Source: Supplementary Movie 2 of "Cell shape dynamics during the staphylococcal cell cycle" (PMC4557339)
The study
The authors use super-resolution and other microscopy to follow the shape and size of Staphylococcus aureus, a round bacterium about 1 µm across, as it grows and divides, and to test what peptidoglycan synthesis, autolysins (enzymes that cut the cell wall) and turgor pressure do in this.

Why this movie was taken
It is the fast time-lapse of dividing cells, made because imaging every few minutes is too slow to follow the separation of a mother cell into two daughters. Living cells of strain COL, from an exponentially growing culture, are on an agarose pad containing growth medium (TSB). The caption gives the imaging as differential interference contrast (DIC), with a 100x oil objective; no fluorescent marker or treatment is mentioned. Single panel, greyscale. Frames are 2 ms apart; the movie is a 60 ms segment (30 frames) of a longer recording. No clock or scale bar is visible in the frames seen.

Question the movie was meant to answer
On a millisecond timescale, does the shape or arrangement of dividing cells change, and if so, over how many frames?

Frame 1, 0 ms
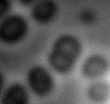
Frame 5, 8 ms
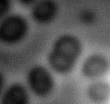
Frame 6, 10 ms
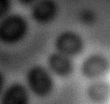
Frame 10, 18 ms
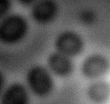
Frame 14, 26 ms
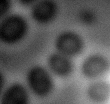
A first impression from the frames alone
The side already indented before the pop seems to stay as the hinge, while the smooth side gapes. Seen: in frames 1-5 only one end of the septal band carries a shallow notch and the opposite outline is almost straight. From frame 6 the wider cleft is on the formerly straight side, and the daughters remain closest toward the notched side. One might have expected the notched side to open first and widest. Inference: the notch may mark a rim that had already partly split or relaxed, so the remaining stress sat in the smooth wall and that wall tore. Alternatively, the notch may be a local wall feature that resists tearing. If this recurs, a visible notch would predict the hinge position rather than the tear position. Projection, cell tilt and directional DIC contrast could also produce the asymmetry.

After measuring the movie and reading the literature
Dividing staph cell opens opposite its deeper dent
In the two splitting bacteria where it could be judged (one measured in this movie, one seen by eye in a figure of the same paper), the daughters stayed closest on the side where the mother was already more dented and swung open on the other, but two cells cannot show that the dent predicts the hinge.

The decisive test, scoring dent side against hinge side over many splits, cannot be run: only one of the paper's ten fast events is supplied.

A Staphylococcus aureus mother cell with a finished septum pops into two daughters in one 2 ms step. The first reader saw a dent on one side beforehand and the wider gape on the other.

The gape is real in this one cell. At usable outline thresholds the lower-right cleft is deeper in 23 to 25 of 25 frames. Three thresholds disagree, two where the outline merges with a dark neighbour and one low cut. The daughters' long axes, at 5-9 and 42-49 degrees against 24 for the old septum, show that they turned in opposite directions into a V. The hinge itself is not resolved; the bridge is broad and almost central.

The dent is weaker than described. Both septal ends are indented, about 0.65 pixel at upper-left and 0.25-0.42 at lower-right. The difference beats camera noise, 0 of 200 simulations, and simple gradient, shading and offset models do not reproduce it. Yet it is about 10-20 nm, below resolution; tilt was not modelled, and a check on other cells was inconclusive.

Does it recur? Movie 1 has two splits, but a sister hides one septal end in each. In the source paper's Fig. 3b, an isolated cell with labelled wall has a kink at the upper-right septal end. Three minutes later the old-wall edges lie about half as far apart there as on the opposite side. That is the same pairing without DIC shading, judged by eye. The Fig. 3d cell has no clear dent and cannot be scored. So 2 of 2 scoreable cells agree, which chance gives one time in four.

Neighbours may matter too. The dark lower-left cell was pushed about 0.4 pixel by the pop, and the Movie 1 and Fig. 3d splits open towards adjoining cells.

Hinged, one-sided separation is already known, and the nearest opened paper calls the hinge randomly positioned. Dents or breaks in the outer wall of wild-type cells with closed septa are known as well. What is left as new is only the coincidence of dent and hinge. The source paper shows it in two figures without reporting it, and the primary Science paper could not be opened.

I conclude that this is ordinary hinged popping, with a dent-hinge match worth counting but not shown to be a rule. Its cause is untested.

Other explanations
The rivals overlap, so the figures do not add to one.
1) Optics, tilt or focus makes the dent difference in this movie (about 0.3). For: it is below resolution; the background is 116 vs 138 at the two septal ends; rims are mostly darker to the upper-left in the three cells sampled; the left septal end is darker before the split, 0.40 vs 0.53. Against: flattening does not remove it; a symmetric model under the movie's background gives 0.06-0.11 px; directional shading at most 0.06 px, and in the direction that darkens the upper-left it gives no excess on the left; noise 0 of 200; Fig. 3b agrees without DIC. Out-of-plane tilt not modelled.
2) The dent is a partly split, relaxed rim and the rest tears (about 0.12). For: outer-wall invagination or breakage occurs in wild-type cells with complete septa; the wall label looks dimmer at the Fig. 3b dent, though it is also dim at the shallower opposite dent. Against: an existing split would be expected to start the tear. No perforation is resolved.
3) The dent is a wall feature that resists tearing (about 0.08). Untested.
4) A neighbour or surface adhesion sets the opening side (about 0.15). For: the dark lower-left cell shifted 0.23 px down and 0.30 px left across the pop, against at most 0.12 px per axis later, so it was pushed; four other cells shifted at most 0.16 px per axis. Both Movie 1 splits open towards a sister and the Fig. 3d split opens towards neighbours. Against: the Fig. 3b cell has no neighbour in its panel; here the V opens away from the pushed cell's side.

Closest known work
Nearest opened: PMC4999543 (passages): in S. aureus and other fast-splitting bacteria, perforations in the peripheral ring precede its asymmetric resolution, leaving a hinge it calls randomly positioned. Same: one-sided tear and hinge. Left as new: only that the pre-split dent side and hinge side coincide, in 2 of 2 scoreable cells.
PMC4864021 (Zhou 2015 Science, primary report): tried, not in the open collection, known only as cited; it may already score this.
PMC6760813 (opened): invagination or breakage of the outer wall in wild-type cells with complete septa; no hinge link in the passages read.
PMC12607732 (opened): stress falls at the equator and may trigger hydrolases; no side asymmetry in the passages read.
PMC5821461 (opened): cracks form at the outer surface before popping.
PMC12203958 (opened): review, fast splitting only.
PMC4557339 (source, opened).

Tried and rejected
Raw contours are distorted by uneven background, so flattened ones were used. Thresholds that failed or reversed are listed in the observation. A lower-daughter fit at 0.75 failed, so fits were repeated at 0.5-0.7 using the outer arcs only. A check crashed and was rerun as a check. Dent control on other cells: inconclusive. Movie 1 as a replicate: one septal end hidden. Figure files are not in the sandbox, so Fig. 3b could only be judged by eye. In an earlier draft I wrote that directional shading gives at most 0.05 px (it is up to 0.06), that neighbours were not measured, and that the match was one event only; corrected here. Literature searches beyond the known papers gave nothing relevant.

